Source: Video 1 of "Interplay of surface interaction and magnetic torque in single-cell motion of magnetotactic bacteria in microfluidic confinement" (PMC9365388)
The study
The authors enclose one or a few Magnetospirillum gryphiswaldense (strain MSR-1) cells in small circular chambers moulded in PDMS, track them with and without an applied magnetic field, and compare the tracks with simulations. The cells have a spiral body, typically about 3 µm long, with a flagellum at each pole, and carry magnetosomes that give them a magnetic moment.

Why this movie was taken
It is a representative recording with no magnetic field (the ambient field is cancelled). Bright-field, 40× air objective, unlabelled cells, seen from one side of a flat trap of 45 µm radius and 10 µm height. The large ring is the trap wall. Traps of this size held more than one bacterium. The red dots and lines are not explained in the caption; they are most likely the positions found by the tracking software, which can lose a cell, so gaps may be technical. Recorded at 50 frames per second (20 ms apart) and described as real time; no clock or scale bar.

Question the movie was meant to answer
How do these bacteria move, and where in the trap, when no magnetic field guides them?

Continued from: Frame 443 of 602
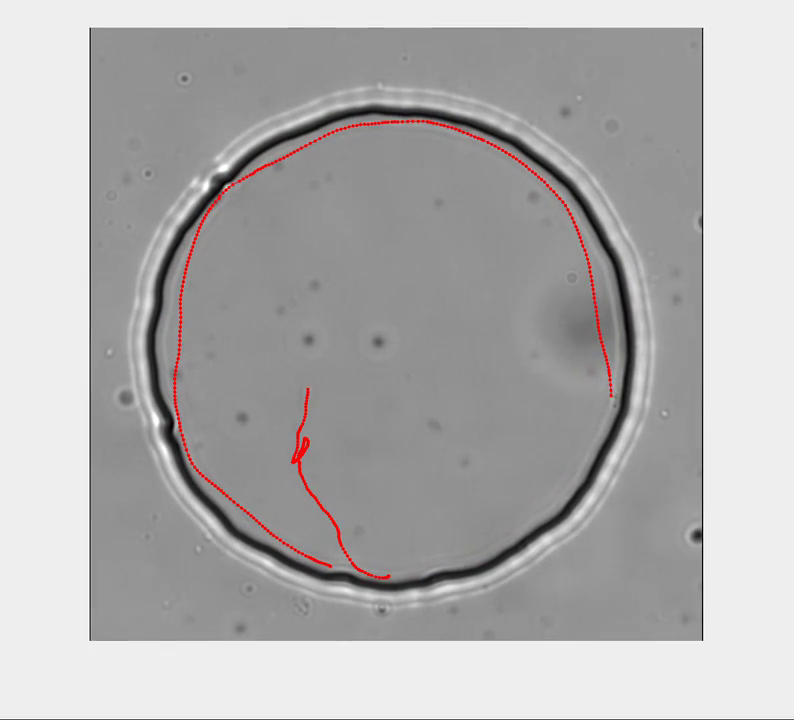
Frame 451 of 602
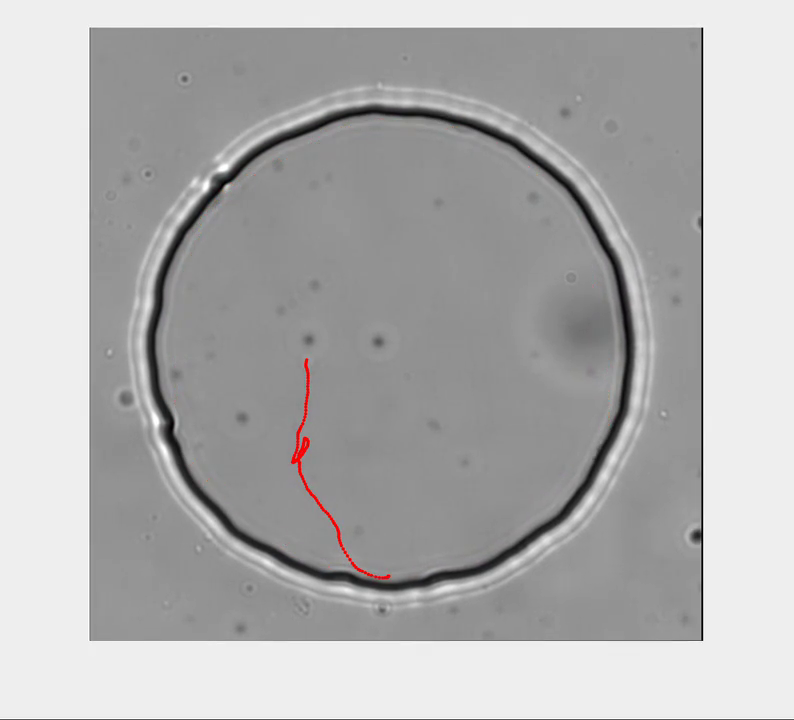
The wall bacterium is being steered round by the concave wall while it keeps pushing: it converges on the surface and turns by about 30° over several micrometres, ending 2–3 µm off on a course nearly parallel to the wall. Its speed, about 60 µm/s over the first 0.1 s, does not visibly drop. This repeats the re-contact pattern, with thrust against the boundary probably turning the body and no need for adhesion or a motor reversal. Its whole path then disappears at once, which is a tracking loss, so its next move is unknown.

The interior bacterium holds the heading it took after its second near-reversal, which makes a lasting return to forward swimming more likely. It advances 5–6 µm at about 35 µm/s on average, slower toward the end, and bends slightly. Its partner and side wall are too far to matter. A stationary particle lies about 4 µm ahead, roughly a body length, so weakening or poorly coordinated flagella more likely explain this slowing than a collision, though floor or roof drag remains possible.

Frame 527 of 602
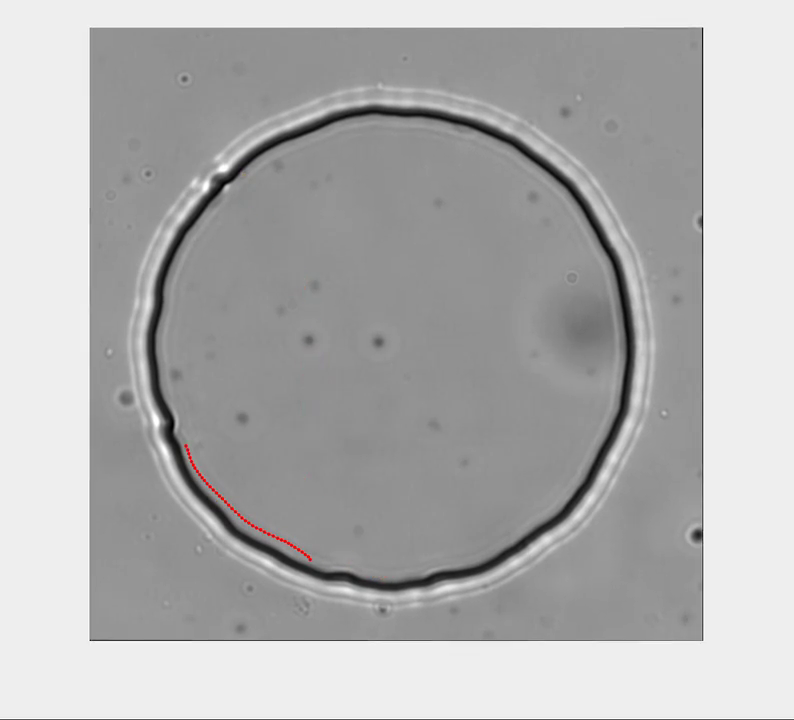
The interior bacterium repeats its back-and-forth: it slows, advances about 5 µm, backs up 4–5 µm at roughly 20 µm/s through a narrow hairpin, then turns again and speeds away at about 60 µm/s. My suggestion that it had lastingly resumed forward swimming was premature. This second episode copies the first in size and speed and again follows a slowdown, which favours brief paired switching of the polar flagellar motors. But the turn occurs about 2 µm beside the stationary particle, so contact could have triggered it. The cell then settles to about 35–45 µm/s and runs to the opposite side wall, slowing over the last few micrometres and reaching it close to a notch, nearly head-on, before its track drops out.

The wall cell was still cruising through its dropout. Its fragments fit one swimmer covering roughly 100 µm, gaps included, at an average near 65 µm/s in the same sense, ending about 2 µm off the wall near the other notch, again bending with the concave surface. In this interval, wall swimming looks steady while interior swimming is interrupted.

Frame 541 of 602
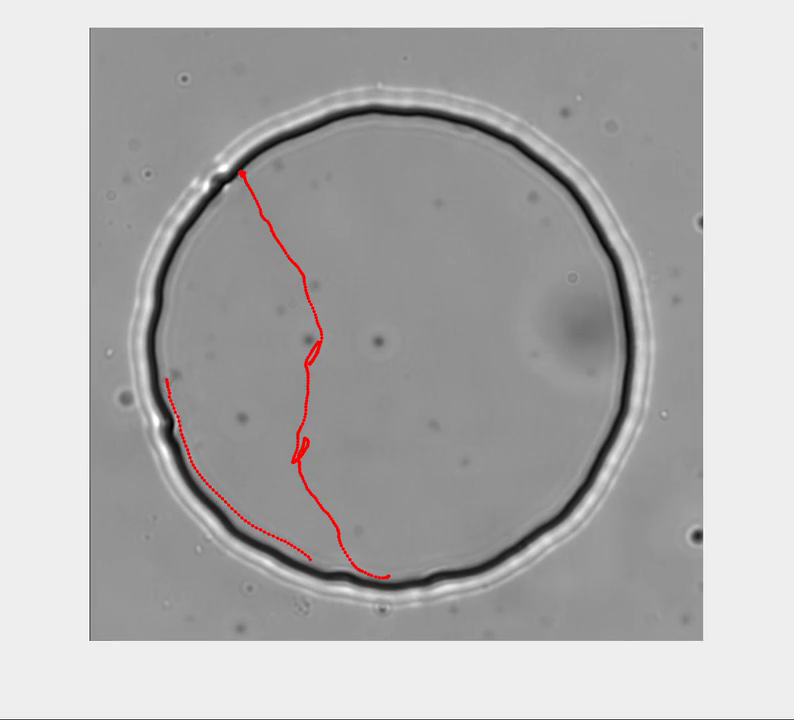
The interior bacterium is held up at the opposite side wall after completing its crossing. Its restored track runs as one continuous trace from the wall beside the bulge, through both back-and-forth episodes, to within about 2 µm of the wall near a notch: about 100 µm in 3 s, nearly all swum earlier. Each episode left its general heading intact, so paired motor switching, if that is the cause, cost time but did not turn the cell back. It met the wall only about 15–20° from head-on, and the track ends in a tight cluster of points. It probably lingers there, since a nearly perpendicular impact gives little torque to turn it, though localisation error at the dark edge could add to the cluster.

The wall cell passes the other notch at roughly 70 µm/s, about 2 µm off the wall, then brakes: its steps shrink over a few frames until its track stands still at the end. This gradual slowing looks more like a real stop than a lost detection. A stationary particle lies beside the stopping point, so contact is possible, but weakening or switching flagella could also halt it, and no reversal is visible yet.

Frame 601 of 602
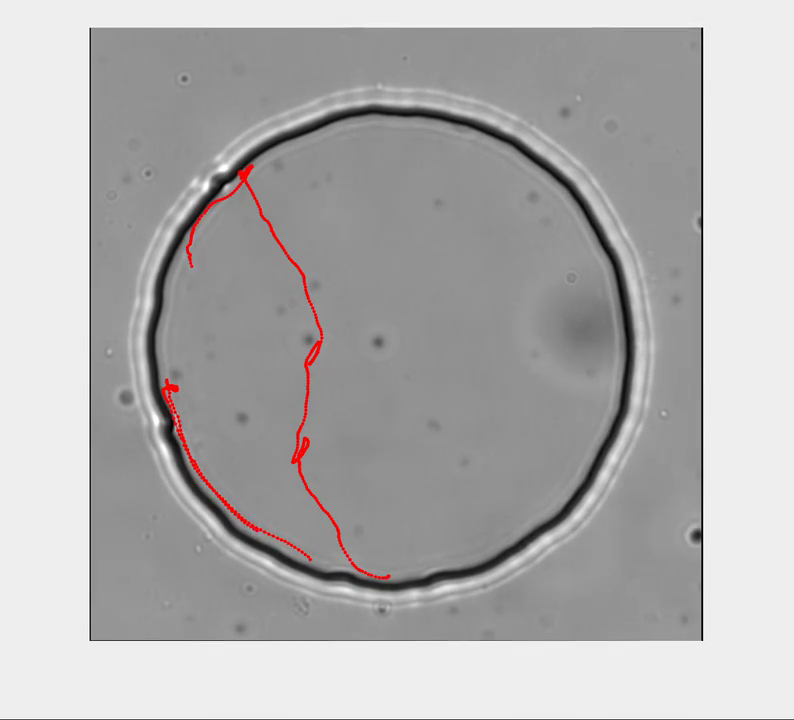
The wall bacterium makes its first lasting reversal: it lingers within a few micrometres of one spot for about 0.6 s, shifting some 2 µm away from the wall and then back to it, and swims back along the wall for roughly 30 µm at 50–70 µm/s, nearly retracing its path. Its halt was real, so wall swimming is not always steady. Turning back within about a body length favours motor switching that swaps the leading pole, though a pivot against the wall or the adjacent stationary particle is possible. In other work on this species in confinement, reversals were rare and not triggered by wall collisions (PMC12045620), so contact need not be the cause. Its partner, 40 µm away, was not involved.

The other cell did linger where it struck the wall nearly head-on, shifting only about 2 µm over at least 0.6 s. It then escapes along the wall, covering about 20 µm while slowing from about 50 to 20–30 µm/s, and ends about 4 µm off. Probably it had to reorient before thrust could carry it along the surface.

Both end near the wall, circulating opposite to their earlier shared sense, so without magnetic alignment the wall guides swimming but does not fix its direction.

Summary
Each Magnetospirillum gryphiswaldense cell propels itself by rotating polar flagella. With the ambient field cancelled, steering came from the flagella, surfaces and diffusion. Two bacteria, their identities inferred across tracking gaps, swam differently: the wall follower mostly at 50–70 µm/s, the other more unevenly, with a median near 40 µm/s in the interior. From 0 to about 4 s one followed the side wall while the other ran, touched the wall briefly at about 1.2 s, then stalled and turned sharply in the interior. At 4.2–4.8 s they traded zones, and by 5.3 s the first was back at the wall. It then circulated in one sense until about 10.8 s, probably because the concave wall kept turning a steadily pushing cell. The other rejoined the wall zone, slowed there, then crossed the trap from about 7.3 to 10.4 s, interrupted by two brief back-and-forth moves (about 8.2–8.5 s and 9.2–9.5 s). It struck the wall nearly head-on and lingered about 1 s. Between 10.8 and 12 s the wall cell stopped, reversed and retraced about 30 µm. Motor switching fits these reversals, but flagella were not resolved.

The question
Without a guiding field, the bacteria combine fast runs with stalls, bends, sharp turns and occasional reversals. They use both zones: one cell spent about 90% of the movie within 5 µm of the wall, the other about a third. The wall holds them for long but interruptible periods, and propulsion returns wanderers to it. Frames 77, 229 and 443 show sustained wall following, 229 and 265 departure and recapture, and 441 to 601 the reversals and full crossing. The movie answers the question partly. It shows these behaviours clearly, but two cells over 12 s, with tracking gaps and no depth information, cannot give general residence probabilities. Without a field-on recording, it cannot show what a field changes either.

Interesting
1. In the interior, both back-and-forth moves covered 4–5 µm at roughly 20 µm/s and restored the heading, yet the reversal at the wall ran at 50–70 µm/s. Brief switches may leave the flagella poorly coordinated, while lasting ones re-establish full thrust. Alternatively, the two directions may differ in speed: elsewhere one cell of this species fell from 30–50 to 5 µm/s on reversing (PMC6817740), although the fast wall reversal shows this is not universal. Moderate confidence in the pattern, low in the cause. Test: image labelled flagella at high speed, and compare chemotaxis mutants.

2. Stalls often preceded turns or reversals, but some ended with the heading little changed. They may be aborted motor switches, or tilting and dragging at the floor or roof. Low confidence. Test: track cells in three dimensions and vary chamber height.

3. Both cells left the wall and slowed along the same stretch (frames 229, 265). Local wall shape or surface residue could eject swimmers, but on a later pass (frame 443) one cell drifted about 5 µm off and returned. Low confidence. Test: map many departures, then compare smooth walls with designed bumps.

